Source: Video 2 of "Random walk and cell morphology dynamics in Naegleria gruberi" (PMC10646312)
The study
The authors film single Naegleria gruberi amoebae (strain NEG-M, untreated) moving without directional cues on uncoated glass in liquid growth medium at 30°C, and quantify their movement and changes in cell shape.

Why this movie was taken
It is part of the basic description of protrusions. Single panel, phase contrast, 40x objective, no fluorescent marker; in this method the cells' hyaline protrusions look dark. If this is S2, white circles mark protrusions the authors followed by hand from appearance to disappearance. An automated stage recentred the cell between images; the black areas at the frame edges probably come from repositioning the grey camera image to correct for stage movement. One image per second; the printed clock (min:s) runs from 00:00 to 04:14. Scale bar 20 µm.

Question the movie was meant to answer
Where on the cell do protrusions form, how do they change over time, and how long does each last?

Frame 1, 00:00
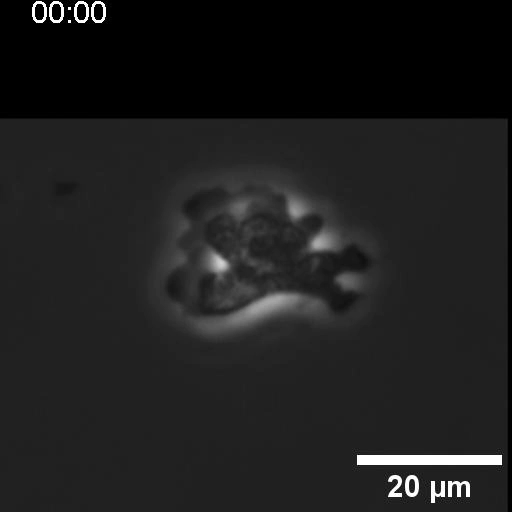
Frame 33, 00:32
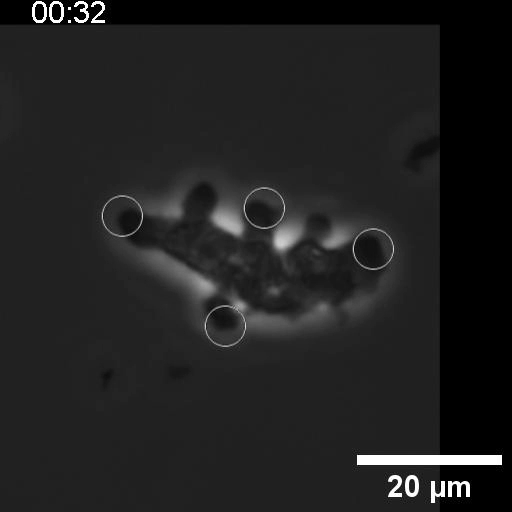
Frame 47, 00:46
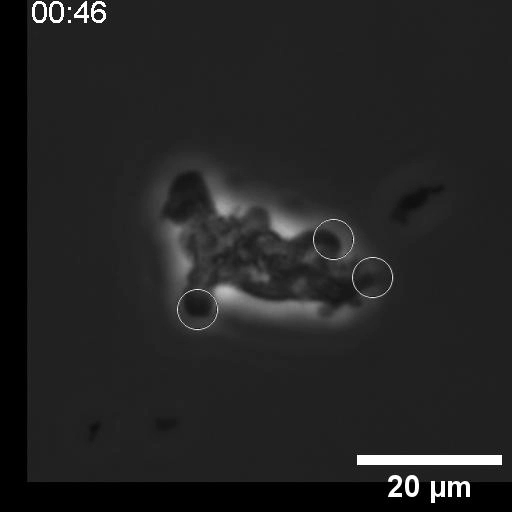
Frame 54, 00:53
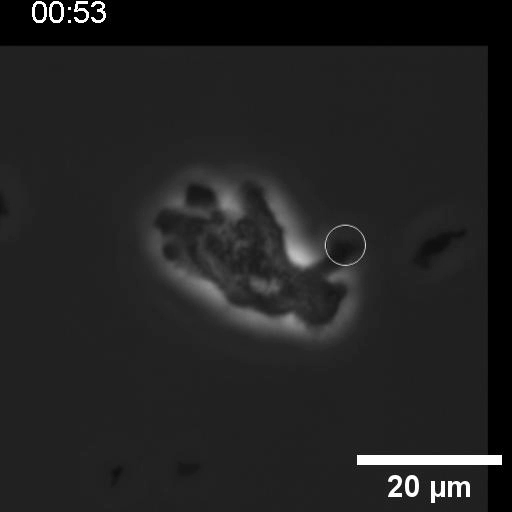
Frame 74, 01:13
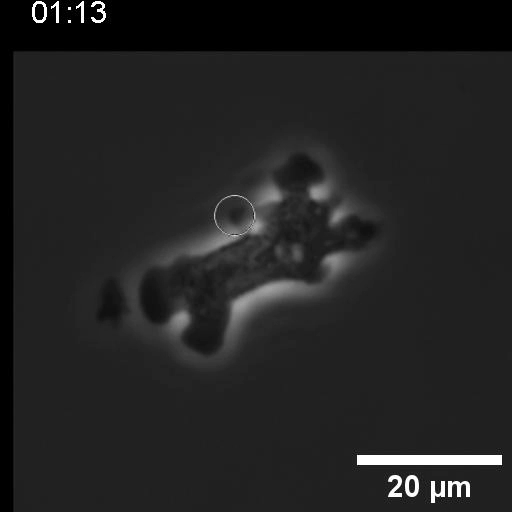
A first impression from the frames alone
Slow stretch-and-shorten rhythm of the whole cell, roughly every 40-50 s, slower than the turnover of single lobes. The cell alternates between long, few-armed shapes and compact, many-lobed ones. It is long near 00:32 (about 36 µm), 01:13-01:20 (about 33 µm or more), 02:07 (41 µm), 02:47 (33 µm), 03:27 (36 µm) and 04:14 (45 µm). It is compact near 00:14, 00:46, 01:34, 02:30, 03:04 and about 03:57. The long states are some 40-55 s apart, although lobes come and go faster. Inference: rival ends stretch the cell until tension or contraction collapses one, giving a cell-scale relaxation cycle. The notes treat each stretch as a separate contest and never test for a rhythm. Caution: one cell, about five cycles, and spans read mostly at chosen times.

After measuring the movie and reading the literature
Amoeba stretches and shortens, but no proven rhythm
One crawling Naegleria amoeba repeatedly stretches out and bunches up, with four of five intervals between stretches lasting 41-47 seconds, but the evidence for a true rhythm depends on how length is measured and rests on this single cell.

First, what is missing. A rhythm claim needs many cells, longer tracks and a simulated-protrusion null; the proposed mechanism needs myosin or adhesion changes. None could be run. I compared one cell with fitted noise only.

The swings are real. This Naegleria amoeba ranges from about 25 to 45 µm in length, and two separately drawn outlines agree at r = 0.96. The reader's long states hold, though 02:47-02:49 is a squat X-shaped cell, and some compact states are mistimed by 7-15 s.

Is it rhythmic? Long-axis maxima fall at 10, 38, 79, 126, 169 and 210 s, so four of five intervals are 41-47 s. In favour, the raw long axis beats noise near 42 s (p = 0.03-0.04) and at 87 s (p below 0.01), the hull axis does so over the wider lag range (p = 0.026), and three length traces show a bump at 41-46 s in both halves. Against, tip-to-tip spans and aspect ratio do not beat noise near 43 s (p = 0.09-0.25); three of five measures failed the spacing test; and over all settings only the raw long axis, one of seven traces, is unusually regular. Interpolating poor frames lifts its p to 0.10, though those frames contain one of the peaks. Noise with the cell's own memory already peaks every 34-38 s. No correction was made for many measures.

A perfect sine as strong as the noise is caught in 86% of runs, one half as strong in 54%. So a weak rhythm is not excluded.

Is it slower than the lobes? Partly: 41-47 s exceeds the published mean protrusion duration of 31 s but lies within its 13-52 s range. Length and outline both lose memory in 8 s.

Only one of five other movies has an interval in range, and each lasts about 100 s.

The paper describes protrusion cycles, dumbbell shapes and elongation excursions, and its elongation modes show no clear 40-50 s peak, though turning could hide one. I found no rhythm claim; several figures remain unopened. The nearest known case is Dictyostelium shape oscillation with 2.5-3.5 min periods.

My reading, an inference: irregular elongation from competing protrusions (65%), a weak oscillation near 43 s (30%), segmentation (5%). 'In the source paper' refers to the stretching that survives, not to the rhythm. Cause is untested, and nothing is claimed beyond this one cell. The authors' tracks of up to 3,600 s could decide it.

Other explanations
1. A weak or noisy whole-cell oscillation near 43 s in this cell. About 30%, including any tension-driven form. For: the long-axis and hull-axis results and both-halves bumps above. Against: 3 of 5 measures failed the spacing test, the result depends on measure and setting, and there are five intervals from one cell. Not excluded: a sine with half the noise variance is missed in 46% of runs, and an irregular oscillator was not simulated.
2. The reader's relaxation cycle, in which tension or contraction collapses one end. At most 5 of those 30 points. The movie measures no tension, adhesion or myosin. Fig. 2C and Movie S5 show one bipolar cell collapsing at one end: one event, not a clock.
3. Measurement artefact producing the regularity. About 5%. Stretching itself is not an artefact (r = 0.96 between outlines). Mask failures near 168-174 s coincide with the 169 s maximum, yet spans also show a maximum there at some settings.
4. A Maeda-type turning of the axis between stretches. Angles at 10, 37, 79, 126, 170, 210, 244 and 254 s are 38, 174, 44, 116, 165, 14, 74 and 93 degrees: 6 of 7 shortest turns have the same sense. Noticed afterwards, not tested; the last two times are not counted maxima.

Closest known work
PMC2581918 (Maeda 2008; opened in passages) is nearest for a rhythm: unstimulated Dictyostelium show elongation, rotation or oscillation patterns in shape autocorrelation, with oscillation and rotation periods of 2.5-3.5 min; in oscillation the cell re-extends at an angle to its long axis. Same: whole-cell shape tested by autocorrelation. Differs: organism, longer period, many cells. It cites Killich et al. and Li et al. for similar cycles (not opened). Left as new: only an unproven period near 43 s in one Naegleria cell.

PMC10646312 (source; opened in passages): elongation excursions and mode autocorrelation in the same organism; no length-rhythm test in what I read.

PMC13598255 (Naegleria under confinement; keyword passages): no length rhythm in the passages returned.

PMC2864235, PMC6799977 (search openings only): amoeboid expansion-retraction cycles by skeleton; a relaxation-oscillator model of migration.

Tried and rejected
Early segmentations failed; a check was usable but had debris and halo errors. Two runs on the other movies gave no usable output and were rerun; in S1 the outline is loose and in S3 debris comes close to the cell. Solidity and area gave no significant peak near 43 s, though area does show bumps at 44 and 42 s in the two halves. A single positive control was uninformative (acf 0.21, irregular peaks) and was replaced by 300 runs per strength. Corrected from my first draft: I had left out the long-lag autocorrelation, the low raw aspect-ratio CV and the spectral peak, all of which favour a rhythm, and had miscounted the spacing test; the odds are moved accordingly.

